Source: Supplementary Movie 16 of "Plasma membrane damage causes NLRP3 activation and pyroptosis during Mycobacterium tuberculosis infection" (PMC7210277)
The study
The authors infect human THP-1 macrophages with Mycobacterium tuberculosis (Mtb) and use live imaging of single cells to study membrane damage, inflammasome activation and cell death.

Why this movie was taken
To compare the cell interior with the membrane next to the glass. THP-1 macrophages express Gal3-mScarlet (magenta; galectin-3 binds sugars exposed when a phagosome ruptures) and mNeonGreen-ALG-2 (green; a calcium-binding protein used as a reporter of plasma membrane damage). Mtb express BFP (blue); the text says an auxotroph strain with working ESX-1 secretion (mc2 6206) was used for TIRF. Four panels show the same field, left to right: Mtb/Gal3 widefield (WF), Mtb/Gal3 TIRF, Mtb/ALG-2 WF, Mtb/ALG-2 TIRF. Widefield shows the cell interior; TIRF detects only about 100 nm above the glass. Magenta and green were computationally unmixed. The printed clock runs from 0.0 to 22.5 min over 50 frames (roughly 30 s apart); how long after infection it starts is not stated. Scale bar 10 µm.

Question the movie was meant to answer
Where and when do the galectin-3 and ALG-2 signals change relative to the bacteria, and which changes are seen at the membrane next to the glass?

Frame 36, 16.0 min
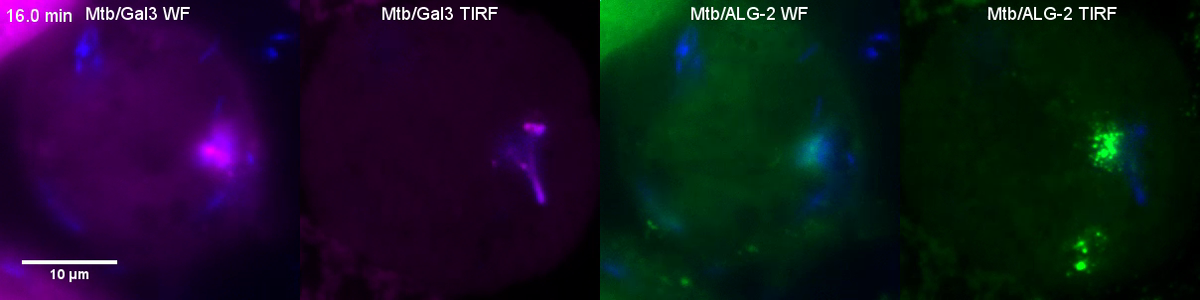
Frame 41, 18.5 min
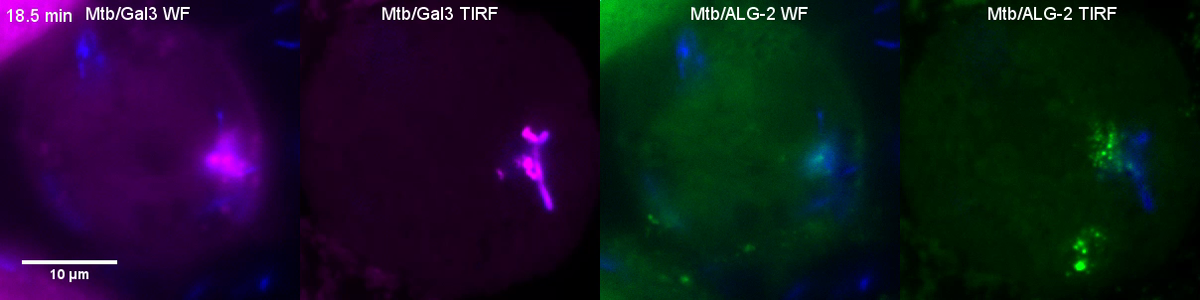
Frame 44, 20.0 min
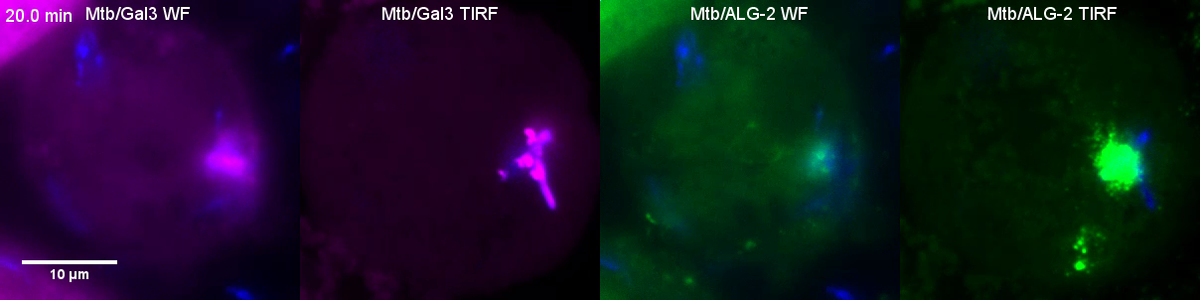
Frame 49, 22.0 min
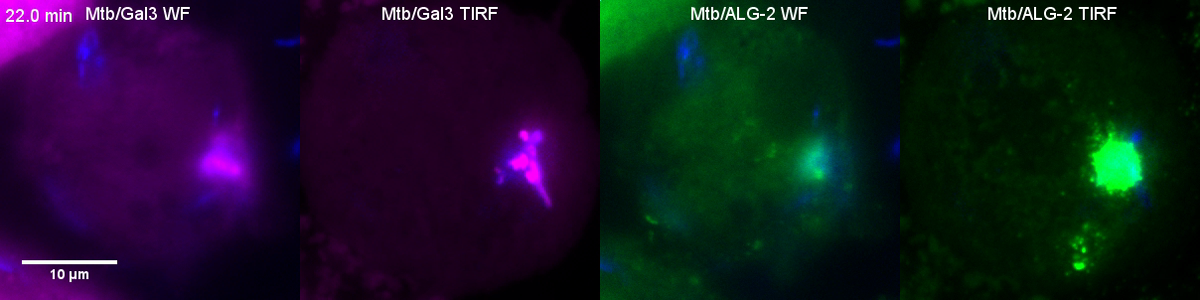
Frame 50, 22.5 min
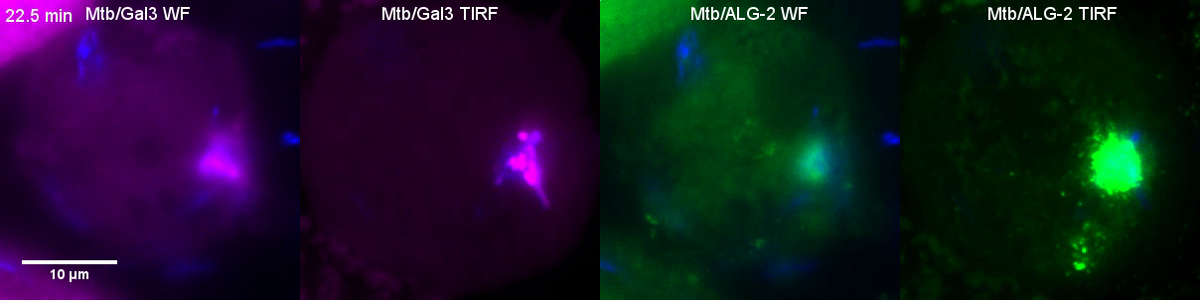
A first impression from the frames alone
The second ALG-2 patch is displaced, rounder and sustained, while the first patch's leftover puncta remain beside it. Seen: the first patch breaks into puncta within about two minutes, whereas the second forms closer to the coated rod, becomes nearly round, and stays dense and growing to 22.5 min. Leftover puncta on the far side of the first patch stay recognisable at the second patch's border with only modest change. Inference: the second is probably a new, larger calcium source rather than a relapse at the same point. The limited brightening of nearby leftovers suggests either a steep calcium gradient or that these remnants are no longer responsive. Repair may have an exhaustible capacity.

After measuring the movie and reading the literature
A second membrane wound beside the shifted bacteria
In one infected macrophage, the membrane-damage marker lit up a second time about 2.4 micrometres from the first patch after the bacterial cluster had shifted by a similar distance; the first patch's membrane took part again, and whether it responded somewhat less than fresh membrane cannot be settled.

First, what cannot be tested. This cell has no calcium, dye-entry or ESCRT-III channel, and the TIRF display saturates. What is seen is where ALG-2, a reporter of plasma membrane damage, accumulates; a new wound, its cause and repair are inferred. All counts for the reused membrane are from 1 cell and one pair of patches.

ALG-2 at the membrane next to the glass lights up twice. Patch 1 appears at 13.0 min, peaks at 14.5 min and fades to puncta. Patch 2 starts at 19.5 min and is still growing when the movie stops at 22.5 min. The first reader is right that patch 2 is displaced: its first signal is about 2.4 µm from that of patch 1, with at most about 1 px of drift. It is about twice as large. 'Rounder' is not robust.

Between the two onsets the bacterial cluster moved. Gal3 and bacterial fluorescence both give about 20-25 px down and 12-18 px right by most measures, against a patch shift of 18 and 16 px; the rest of the cell did not move, and most of the motion came before patch 2. Patch 1 also lay under the cluster when it formed. The simplest reading is a new focus beside the shifted cluster. Movie 14 limits this: it has a second, displaced episode, but there the focus changes sides relative to the bacteria. So I claim a displaced second episode in 2 movies, and agreement with bacterial motion in 1.

Is the old membrane exhausted? Not wholly: 49-62% of patch 1's area lies inside saturated patch 2, and early gains are similar to those of fresh membrane. Against my reading, pixels matched for starting brightness gain less by 22.5 min if they belonged to patch 1 (for example 84 v 162 at 6-9 px), and the display ceiling does not explain this. In favour of ordinary directional growth, fresh sectors flanking the used arc gain 117 and 116, within the used range of 81-124; other fresh sectors span 75-185; and patch 1 was itself uneven by direction. Partial refractoriness stays possible, about one in five to six.

Fig. 6c shows the leftovers and arrows only patch 2; patch 1's peak is not among its panels. Supplementary Fig. 6 and Fig. 8a show no second episode. Repeated influx and ALG-2/ESCRT repair are known with candidalysin. This is a new instance of known behaviour, of modest interest.

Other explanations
1. Partial local refractoriness (about 20%). FOR: with starting brightness limited to 40-75 and used pixels unsaturated, gain at frame 50 is lower in used membrane: 125 v 178 (3-6 px from edge), 84 v 162 (6-9), 57 v 105 (9-13). So the display ceiling does NOT explain it. Unmatched comparison: 120 v 177, 79 v 121, but 45 v 45 at 12-15 px. AGAINST: the early response is similar or mixed (matched, frame 44: 33 v 34, 22 v 17, 15 v 10; frame 45: 61 v 77, 40 v 51, 25 v 23); fresh sectors flanking the used arc gain the same (117, 116) and right-side fresh sectors less (75-89); the high fresh values come from the lower left (178-185), where the patch grew; patch 1, on membrane that had shown no earlier patch, already varied 42 to 141 by direction. Complete loss of response is excluded by the 49-62% re-saturated area.
2. Relapse or continuous growth of the first wound (about 10%). FOR: the patches overlap and patch 2 starts touching the leftovers. AGAINST: the first gain is offset 2.4 µm; TIRF mean over frames 42-44 is 114, 136, 182 at patch 1 and 80, 219, 253 at the new origin.
3. Display, focus or unmixing artefact (about 5%). FOR: saturation; faint green on some Gal3 blobs in frames 39-42. AGAINST: bright magenta rod tip has green 18-27; drift at most about 1 px; the lower reference puncta do not jump together.

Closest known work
NEAREST: PMC7210277 (source, opened). Same movie; Mtb-localised ALG-2 after Gal3, appearing as Mtb enters TIRF range. Left as new: the measured offset between two successive patches in one cell and the comparison of old with fresh membrane.
PMC8755444 (opened, passages): candidalysin causes repeated calcium transients; ALG-2/ALIX/ESCRT-III sheds damaged membrane; cites oscillatory recruitment of repair machinery with streptolysin O. Same: repeated episodes. Differs: toxin/fungus, epithelial cells, no patch geometry in the passages read.
PMC3413670 (opened, passages): repeated wounds reseal faster in MDCK cells. Same: repeat wounding. Differs: mechanical wounds, resealing speed not ALG-2; does not test local responsiveness.
PMC13762749 (opened, passages): small wounds give transient, large wounds persistent ESCRT-III in C. elegans. Same: size goes with persistence. Differs: laser wounds, VPS-32.
PMC10907313 (abstract only): calcium-dependent direct ALG-2 binding to acidic membranes.

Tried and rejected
Drift (at most about 1 px). Duplicate frames. Roundness over four thresholds: not robust. Cluster shift as a refocusing artefact of one channel: Gal3 and BFP agree over seven thresholds and by cross-correlation, though both can be affected by focus. My earlier reading that the display ceiling explains the used-membrane deficit: withdrawn after the baseline-matched test. Refractoriness retested by adjacent sectors: no step at the border. Cell-wide rise of puncta with patch 2: none. Summed TIRF Gal3 as evidence: replaced by a count of bright pixels, because the sum jumps at frame 29, probably with background or crosstalk. Movie 17's second calcium rise: patch stays within about 2 px, so not a displaced episode. Movie 21 thresholded centroid includes scale-bar pixels; read by eye only.

